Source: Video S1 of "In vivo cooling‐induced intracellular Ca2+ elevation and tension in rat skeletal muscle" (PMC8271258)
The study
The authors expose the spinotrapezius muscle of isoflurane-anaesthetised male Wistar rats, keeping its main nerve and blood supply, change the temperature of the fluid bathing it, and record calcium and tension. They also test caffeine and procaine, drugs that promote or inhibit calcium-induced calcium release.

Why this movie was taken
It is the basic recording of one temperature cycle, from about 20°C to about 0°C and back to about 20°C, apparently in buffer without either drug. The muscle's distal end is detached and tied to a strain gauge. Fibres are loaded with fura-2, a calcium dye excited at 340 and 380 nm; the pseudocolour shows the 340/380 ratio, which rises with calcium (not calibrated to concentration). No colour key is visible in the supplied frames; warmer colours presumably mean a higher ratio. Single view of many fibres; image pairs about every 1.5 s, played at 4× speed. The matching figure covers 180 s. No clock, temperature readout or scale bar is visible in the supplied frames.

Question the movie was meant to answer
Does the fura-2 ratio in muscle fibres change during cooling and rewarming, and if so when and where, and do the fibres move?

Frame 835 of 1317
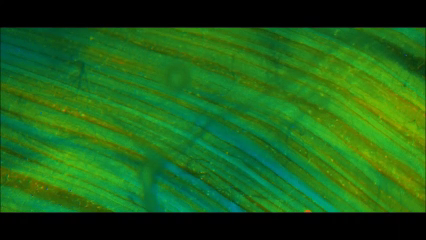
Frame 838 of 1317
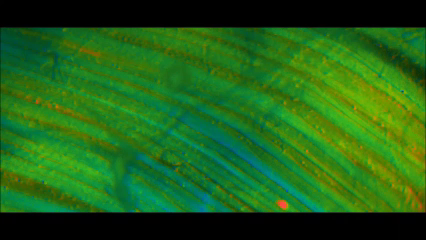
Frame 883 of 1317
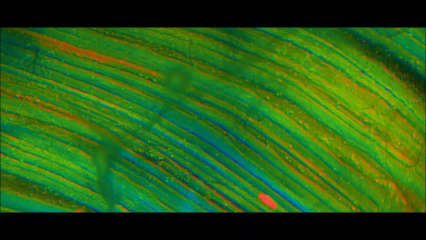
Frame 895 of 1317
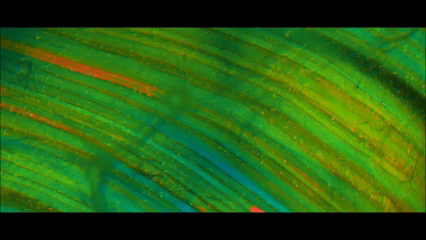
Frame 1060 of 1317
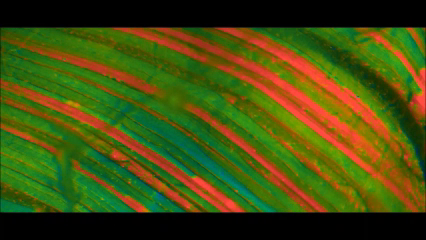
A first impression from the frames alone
The first site to reach the top of the scale seems to lie on, or next to, the last fibre to recover. The compact spot is already at the top of the fura-2 scale at frames 835-838, when almost everything else is low. It lengthens along the fibre axis by 883. Judged by eye from its offset to the thick probable vessel at lower left, it lines up with the left-of-centre fibre that is still overloaded at 1087 after its neighbours have cleared. Inference: a weak segment (leaky RyR1, membrane lesion or poor SERCA) may both start overload and delay its clearance. The notes treat the spot and the slow fibre separately. The upper-left fibre was also early but had faded by 1087, so early onset alone does not predict slow recovery.

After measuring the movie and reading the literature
First calcium hot spot is on another fibre
In one cooling cycle of a living rat muscle, the small spot that first reaches high calcium in view lies on the fibre beside the last one to recover, not on it, and any link between early start and late recovery among fibres is too weak to establish from about ten fibres.

Several tests could not be run: there is no second cycle, no staining, and the spot's core leaves view before it clears. What follows rests on one pair of fibres in one cycle.

A rat back muscle is chilled to about 0°C and rewarmed while a dye reports calcium. The first reader noticed that the first spot to reach the top of the scale seemed to sit on, or next to, the fibre that recovered last, and proposed a weak segment that both starts overload and delays clearance.

The spot and the slow fibre are both real. The spot is saturated by 838 and lengthens along its fibre. The left-of-centre fibre is the last of 11 sampled to fall through a fixed level, although that rank fails at two lower levels.

They are different fibres. The spot was followed in every distinct image pair from 838 to 1078. It lies about 8 px to one side of the slow band's axis. Single frames show two red bands with a dip between them, and just upstream the slow band is red while the spot's fibre is low. The slow fibre began from its own focus at its upper-left end at about 904. After correcting a registration slip, the near end of the spot segment read 0.60 at 1087 against 0.83 for the slow band's nearer strand. The segment's interior was still high when last seen, so the spot's full recovery is unknown.

Does early onset go with late recovery? Every correlation leans that way, and the slow fibre was the second earliest to start. None is significant: -0.51, p=0.11 for 11 fibres; -0.42, p=0.23 without the slow fibre; p=0.08-0.51 over four thresholds. The earliest of the 11 recovered mid-range. A simple temperature threshold differing between fibres would give such a tendency (inference). The specific claim, that the spot explains the slow fibre, fails; the general one is open.

The paper shows the spot in Fig 1a and the adjoining segment in Fig 1b. It says rises are site-specific and appear to propagate, and invokes uneven sensitivity of calcium release. It plots neither fibre. RyR1 leak, membrane lesion and poor SERCA are untested.

One by-product: the front in the spot's fibre creeps about 40 px, stalls near the coldest point and draws back slightly on rewarming, with no step visible there beforehand. It may be a boundary set by temperature, but this is one fibre and a hidden anatomical boundary is possible.

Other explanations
1. A weak segment at the spot both starts overload and delays clearance of the slow fibre: about 4%. For: near-contact. Against: different bands, and the slow fibre starts elsewhere.
2. A narrower form: the slow fibre's own early focus (about 904) and its slow clearance share a cause: about 25%, untested. For: 2nd earliest start and last clearance of 11; all onset-recovery correlations are negative. Against: none reaches p<0.05, and the earliest of the 11, the upper-left fibre, recovered mid-range at about 1079.
3. Spot and slow band are strands of one wide fibre: about 7%. For: the slow band itself shows two strands with a faint seam. Against: the spot's front stays sharp near s=198 px at 1021-1048 beside a fully red band.
4. One fibre's overload delays its neighbour: about 4%. For: adjacency. Against: the slow band is slow at s=40-180 px too, away from the spot segment.
5. Artefact of movement between the 340 and 380 nm exposures: excluded for the spot, which persists through still pairs; real for the stripes at 877-886 and a caution at 1069-1087 (shifts about 17-25 px per pair).

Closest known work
Nearest, opened: PMC8271258, the source. Same movie, same heterogeneity and propagation. Left over: the identity of the two fibres, the recovery order and the halted front.
PMC5350183 (opened in part): calcium injected into single rat spinotrapezius fibres in vivo triggers store release, blocked by RyR or SERCA inhibition; same muscle and imaging by 340/380 ratio. Differs: the start is imposed by a pipette, no cooling; recovery order not addressed in the parts read. It cites Cully 2014 for propagation inside the SR; that paper (PMC4192700) was not in the open collection.
PMC3337403 (abstract only): rapid cooling releases SR calcium in ferret heart muscle; different tissue, no fibre mapping.
Chawla 2001, Konishi 1985 and Sudo 1990 are known only through the source's citations.

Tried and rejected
- My first reading of the onset-recovery sign was wrong: negative rho favours the reader's direction. Corrected here; still not significant.
- My first recovery figures at s=202-208 were affected by registration slip along the fibre; replaced by a check.
- Pixelwise onset-recovery (rho -0.24, 14,600 pixels): pixels are not independent, so not used.
- The front follows the same course at thresholds 0.7, 0.8 and 0.9, except at 886 and 1069.
- Before about 964 the local slip check is weak (correlations about 0.2-0.7, some spurious lags), so early front positions carry about 2-4 px error.
- Hue index is clipped at the top, so peak heights are not compared.

